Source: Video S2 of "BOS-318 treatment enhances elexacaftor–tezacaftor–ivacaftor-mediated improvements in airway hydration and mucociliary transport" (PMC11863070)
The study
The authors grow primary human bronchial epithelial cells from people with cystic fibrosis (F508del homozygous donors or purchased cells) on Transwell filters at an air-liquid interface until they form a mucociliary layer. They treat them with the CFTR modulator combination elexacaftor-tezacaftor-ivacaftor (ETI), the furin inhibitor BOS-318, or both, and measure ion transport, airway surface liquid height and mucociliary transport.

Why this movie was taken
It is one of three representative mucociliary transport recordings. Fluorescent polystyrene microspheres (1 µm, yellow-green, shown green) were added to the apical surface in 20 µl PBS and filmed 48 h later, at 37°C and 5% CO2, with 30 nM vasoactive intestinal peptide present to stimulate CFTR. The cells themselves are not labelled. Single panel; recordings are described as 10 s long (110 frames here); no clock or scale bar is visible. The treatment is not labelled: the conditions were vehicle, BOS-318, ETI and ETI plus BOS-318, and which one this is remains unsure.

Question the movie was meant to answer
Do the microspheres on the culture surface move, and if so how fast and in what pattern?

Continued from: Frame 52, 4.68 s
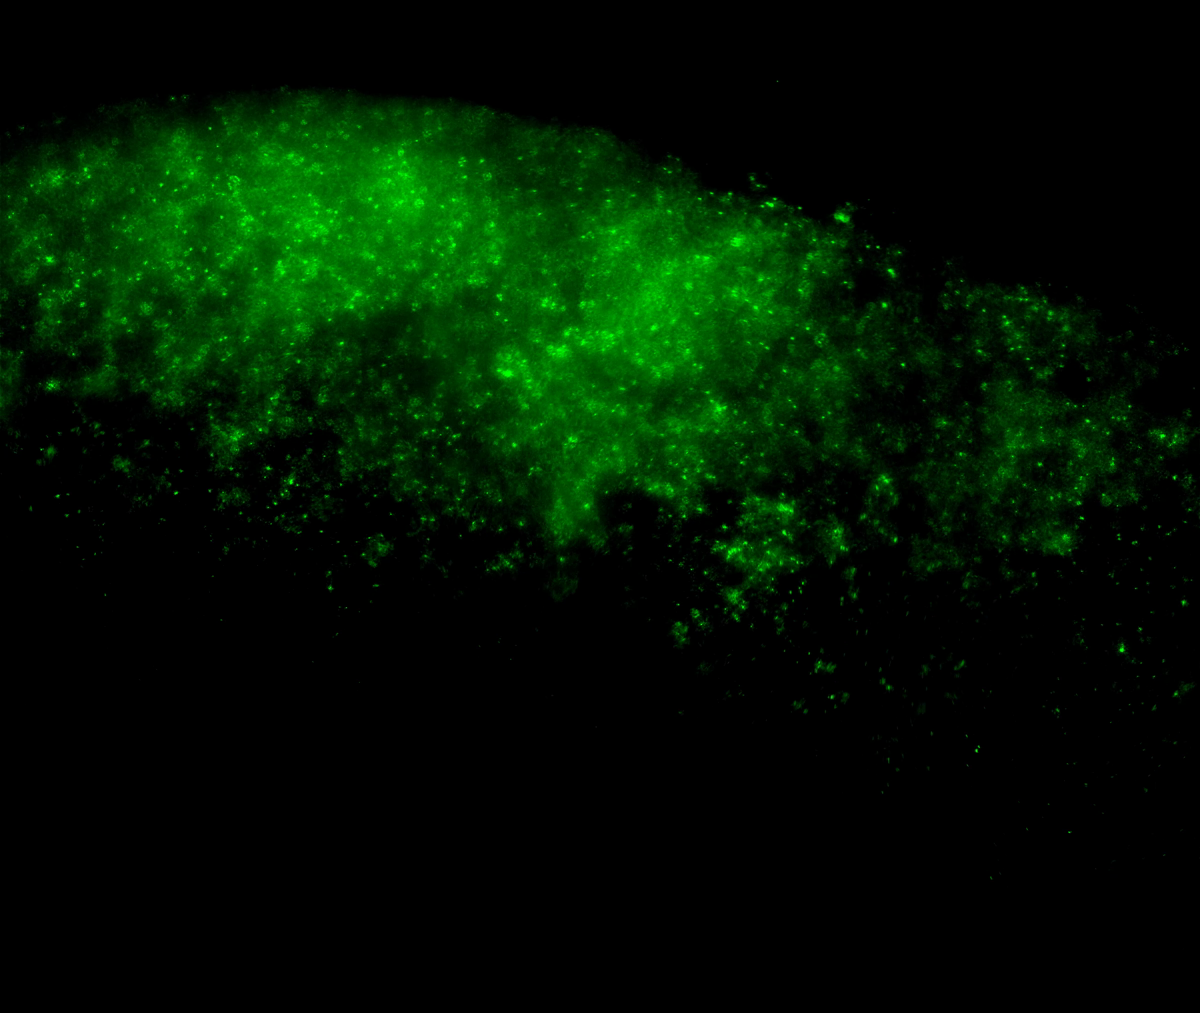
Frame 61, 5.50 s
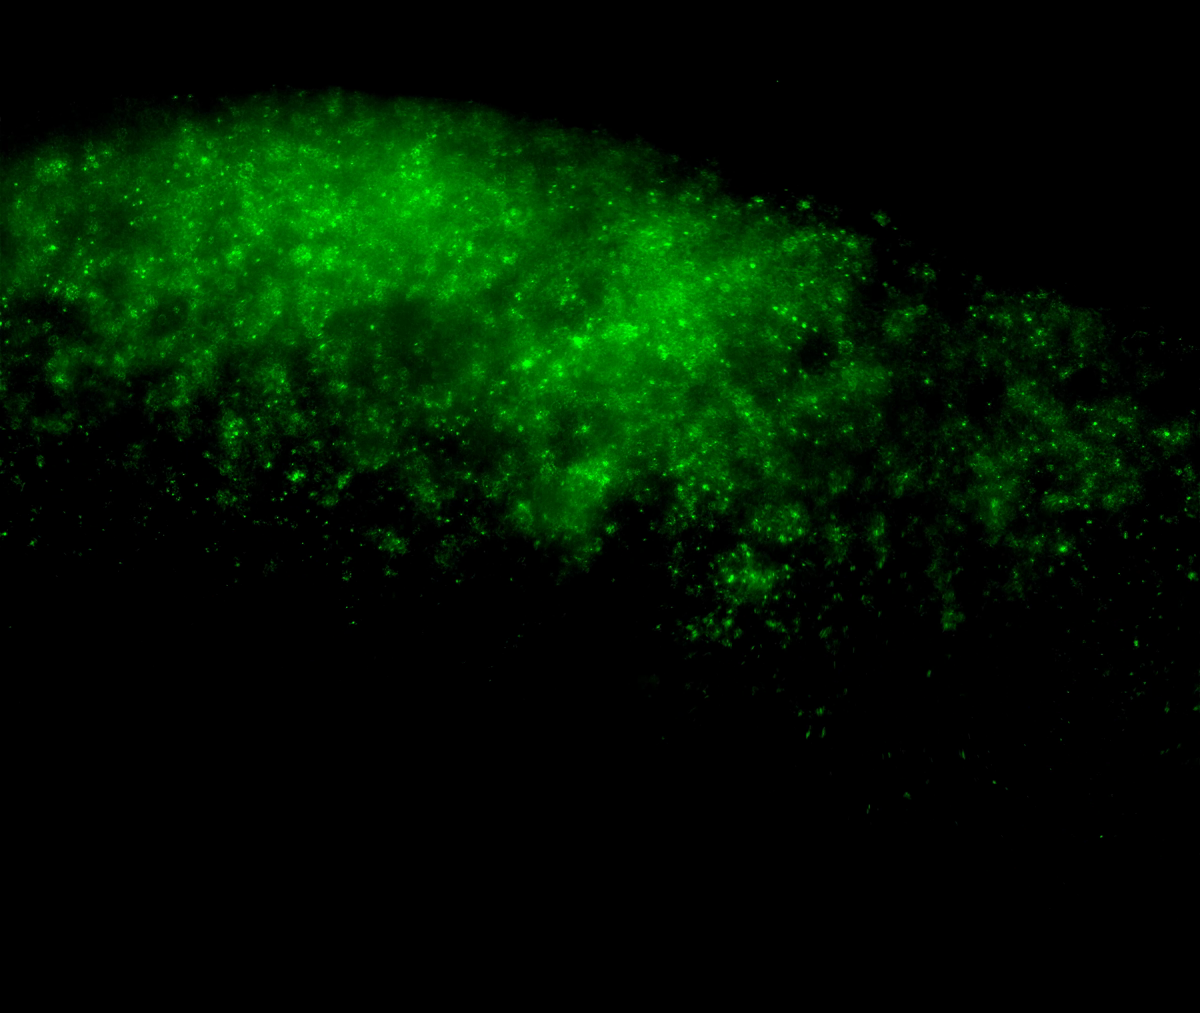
Cilia-driven flow keeps the surface layer moving, and the left part of the band, which moved right and down at the start, now climbs as it moves right. The reversal therefore extends well beyond the tongue, as expected if a broad region of linked mucus is being turned by neighbouring flow rather than by cilia changing their beat.

The tongue has stopped lengthening. Its faint tip drifts up and slightly right toward the mass, with nearly all its beads rising, while the stump broadens and brightens. A firm hold on the epithelium therefore looks less likely than it did, unless a tether let go. The rising stream probably sweeps the mucus in, though elastic recoil or movement in depth could contribute.

Within the mass, the knot on the upper edge still travels right about twice as far as one on the trailing side, and a dark hole opens near the leading side, as expected if stretching thins or parts the gel.

To the right of the tongue, the loose cluster spreads, moves left and down, and splits into two groups. Beads below and beyond it also travel downward. Rising on the left, rightward flow above and downward flow here fit a clockwise turn, but no bead completes it.

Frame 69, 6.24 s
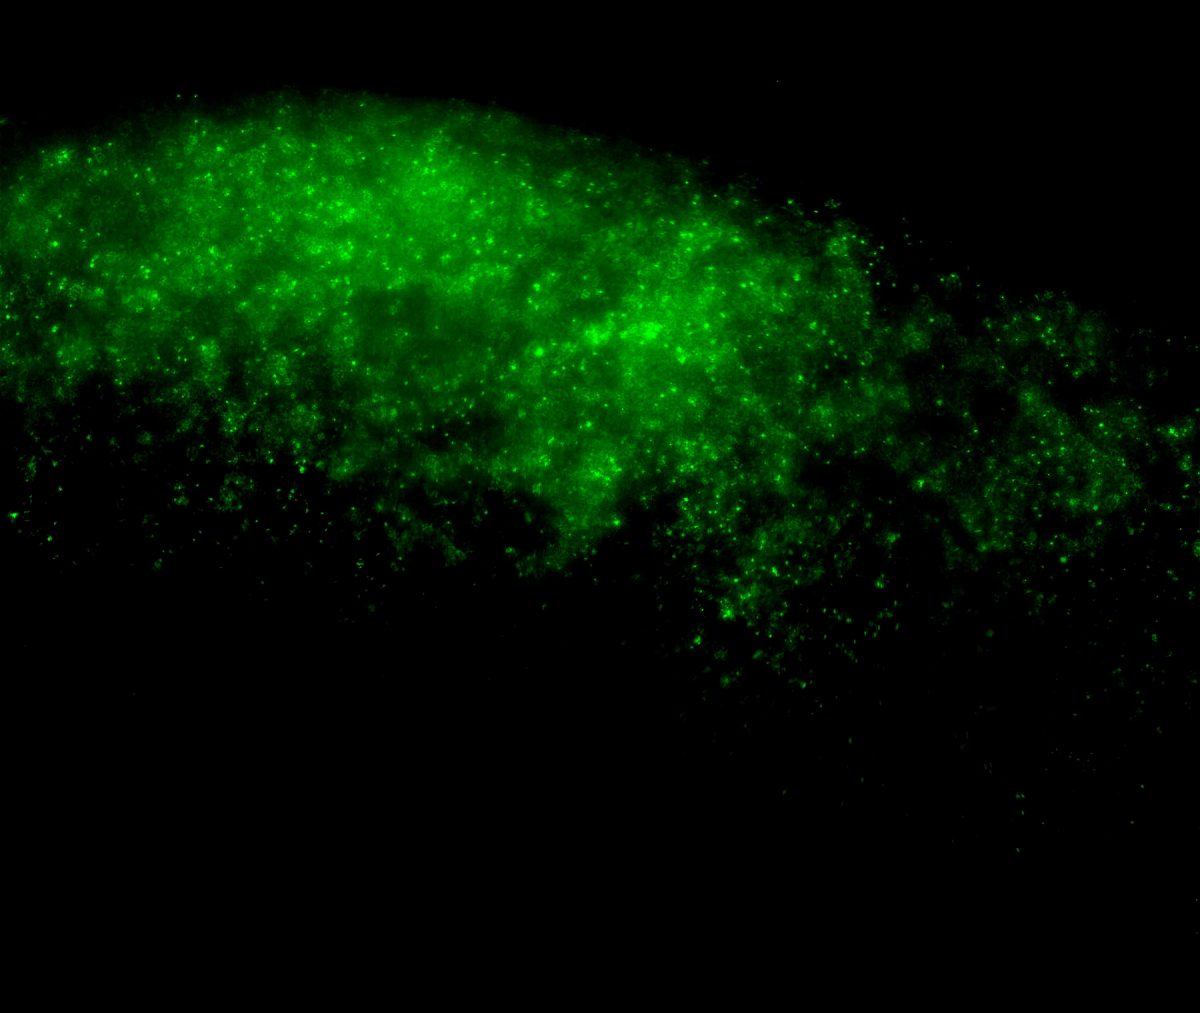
Cilia-driven flow now circulates clockwise around the tongue and the mucus just right of its base. Beads rise to the left, move right through the mass, descend on the right, and a slower drift beneath mostly runs left. The four sides agree for the first time, although different beads mark each side and none has had time to travel round. In other bronchial cultures, circular mucus flow formed over circularly ordered ciliary beats (PMC5799192), but cilia are not visible here, so that cause remains a guess.

The tongue has gone from broadening to narrowing. Its blunt stump holds its width at first, then tapers, while a fainter tail extends down and left, although most of its beads still drift slowly upward. Mucus probably yields under drag near the slow centre of the turn, or a thicker fold is sliding through focus.

The dark hole near the mass's leading side fills within about half a second, so gaps do not persist as tears; neighbouring gel, or mucus at another depth, moves across them. A row of bright clumps inside the mass keeps together, its two ends moving at similar speed but its trailing end climbing more, so it rotates clockwise as it goes.

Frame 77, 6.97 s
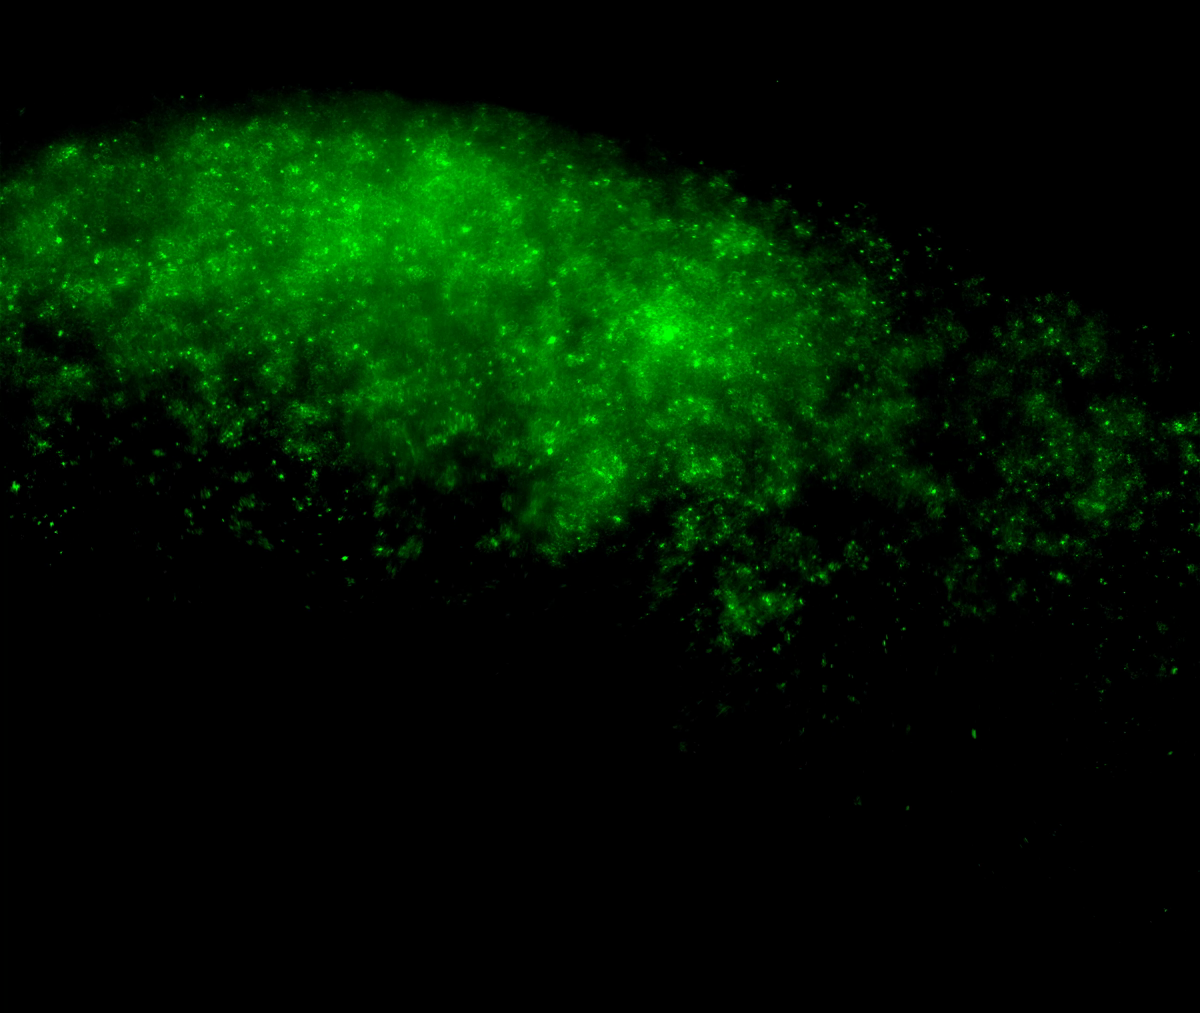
Cilia-driven flow is still turning the surface layer over, and the evidence for a clockwise swirl around the tongue's base improves. Beads left of the tongue climb faster than before, the mass above moves right, beads on the right descend, and a slow drift beneath runs left. Different beads supply the pieces, so this is a circulating pattern rather than one bead's completed loop.

The band's left end is not part of that turn. A bright bead at its very edge climbs slowly, but most beads along the nearby inner edge now move down and right, and then join the rising stream. This begins to look like a neighbouring turn in the opposite sense.

The row of clumps in the dense mass fades into a single compact, hazy focus that shifts only slightly right. Its mucus-held beads probably separated or moved in depth.

The tongue's tip stays almost in place while its stump broadens into a blunt lobe. A slow centre of circulation would hold mucus there without a tether, though a partial hold remains possible. To its right, the elongated scatter gathers again into a compact cluster, while trailing beads fade below, perhaps left behind or out of focus.

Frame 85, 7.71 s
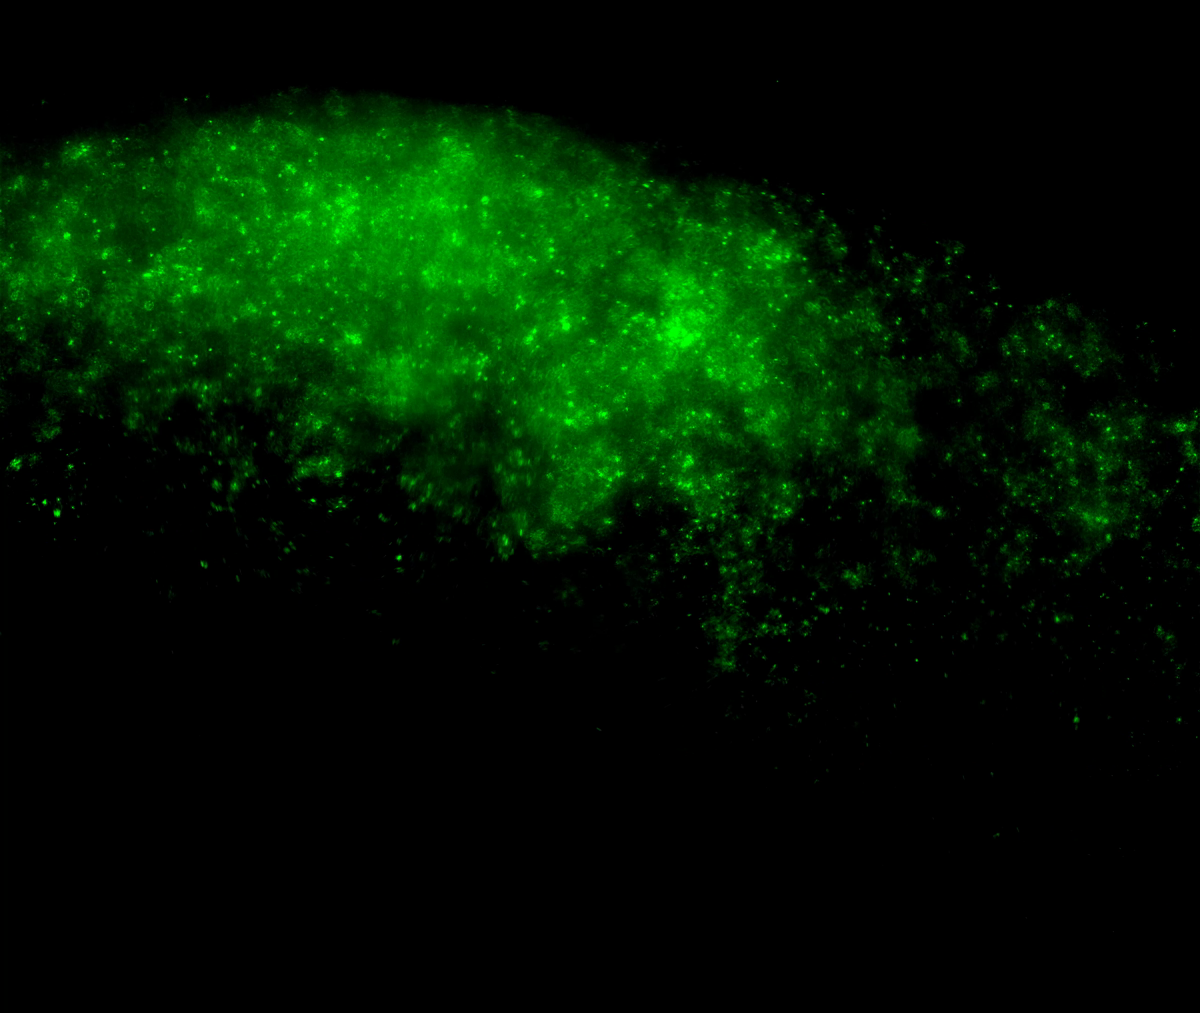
Cilia-driven flow now forms two neighbouring turns with a fast rising stream between them. Beads left of the tongue stretch into near-vertical streaks and climb about one and a half times as fast as the mass moves right above them. They feed the clockwise turn around the tongue's base: beads descend on its right, and under the tip they drift left, back toward the rising stream. Farther left, beads descend and then sweep right into the same stream, as in a counterclockwise turn. In other bronchial cultures, swirls of both senses coexisted (PMC5799192); cilia orientation is not visible here.

At the measured speeds a bead would need roughly 20-30 s to go round the clockwise turn, so the lack of a completed loop in a few seconds says little against it. Near its centre, beads barely move, which explains the slow tongue without requiring a hold on the epithelium.

Right of the tongue, the compact group moves down and left, thins, and after about 7.6 s hangs as a column of beads below the mass. Mucus probably keeps these beads loosely linked while the lower end is carried away. The streaked bead below the band's right part keeps descending but dims, probably leaving focus.

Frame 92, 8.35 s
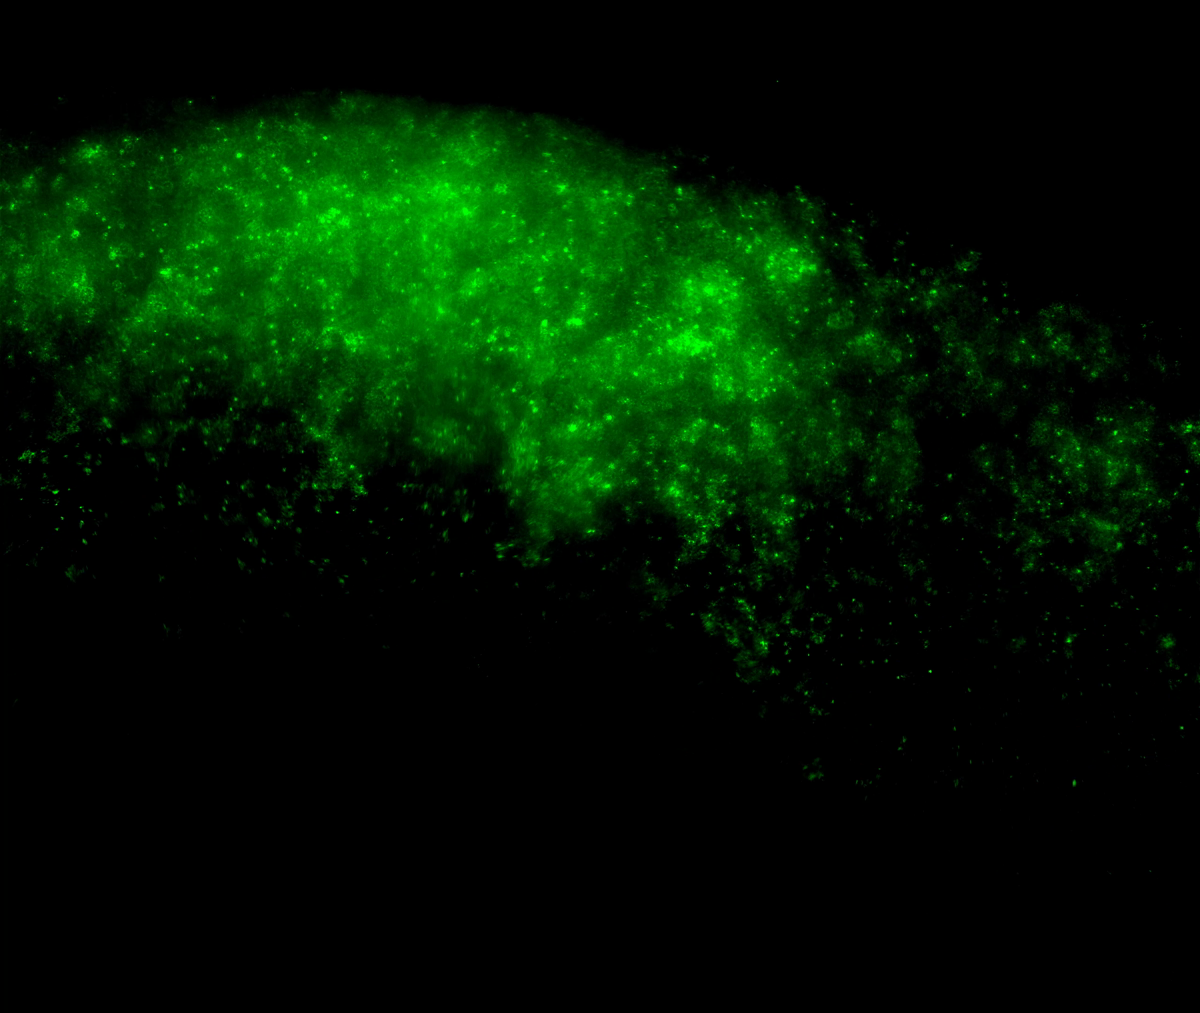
Cilia-driven flow keeps both neighbouring turns going. Beads left of the tongue still rise in near-vertical streaks at about their fastest, while those under its tip form near-horizontal streaks and move left, the return limb of the clockwise turn. Beads on its right descend. At the band's left flank other beads descend and sweep right, as the counterclockwise turn beside it requires, so descent at both outer flanks does not argue against the swirl. One bright bead there descends and dims, while the bright bead seen climbing earlier is a different one, still near the edge and now moving right.

The bead column below the mass did not keep narrowing. Its lower end drifts right and slightly down, beads spread sideways, and its link to the mass becomes sparse, as expected if weak mucus links are giving way.

The tongue narrows and the gap on its left fills with haze, probably as mucus folds or another layer slides across. Within the mass, the bright knot's upper part moves right about twice as fast as its lower part, so shear persists, as expected where gel passes from the slow centre of the turn to its faster rim.

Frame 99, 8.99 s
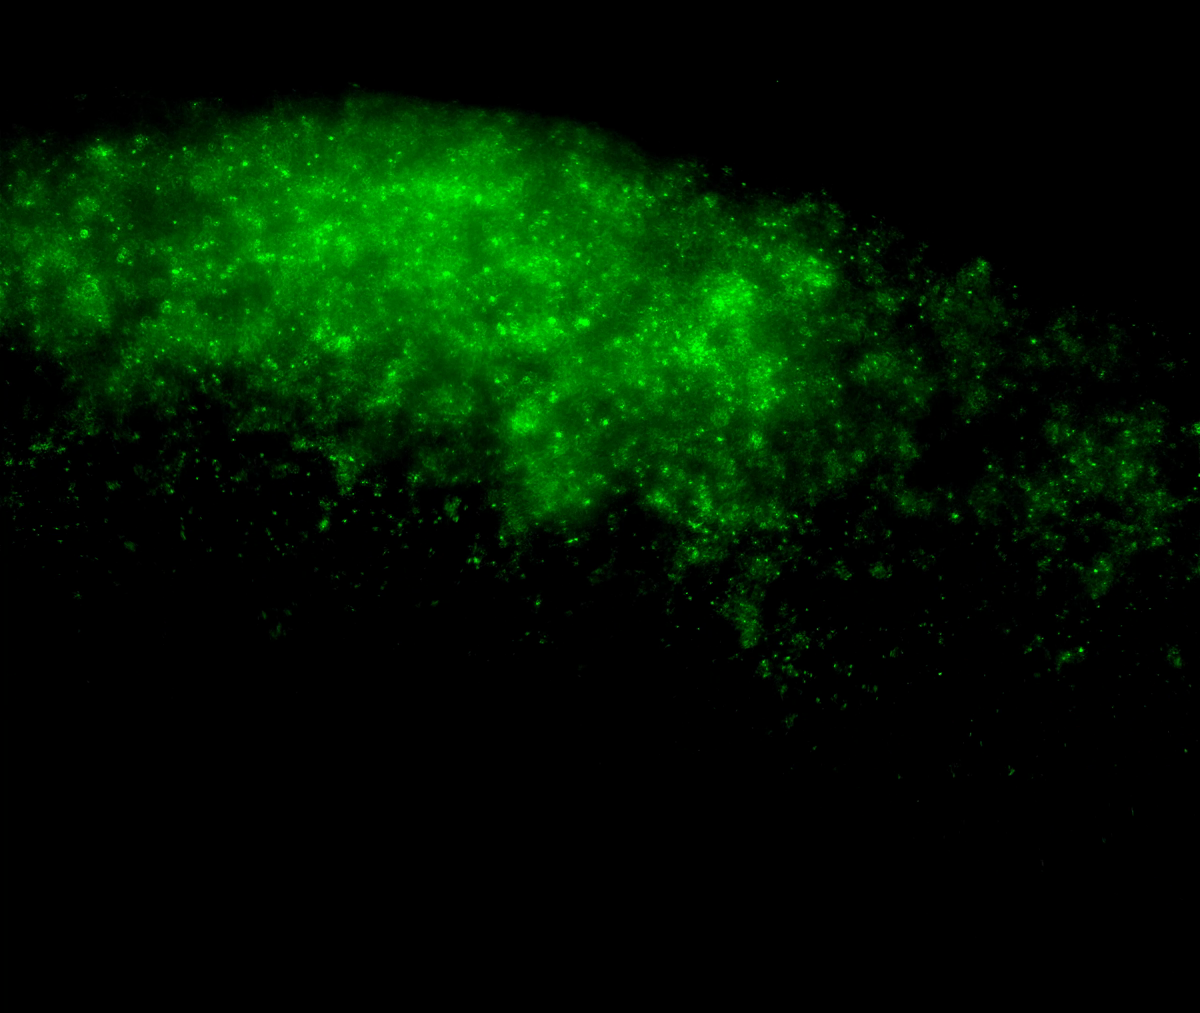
Cilia-driven flow still circulates around the tongue's base but is weakening: the rising stream left of the tongue has lost nearly a third of its speed, and the mass above moves more slowly too. Beads beneath the notch and tongue still creep left while the mass above moves right, so this backflow is probably the lower limb of the clockwise turn. The opposite turn on the left also slows.

The loose cluster right of the tongue, which had been spreading, condenses by about 8.6 s into a narrow clump that then stays almost in place, while scattered beads lie below and to its right. This softens my view that its links were giving way: mucus probably re-bundles where streams converge, although another strand coming into focus would look similar.

The tongue shortens slightly as its fringe of beads disperses, and a compact bright bundle forms along its left edge within about 0.3 s, probably as a fold of mucus delivered by the rising stream.

In the bright knot, the upper part again outruns the lower, and the clump at the leading edge turns right and downward, following the outside of the turn. Transport continues without a stall.

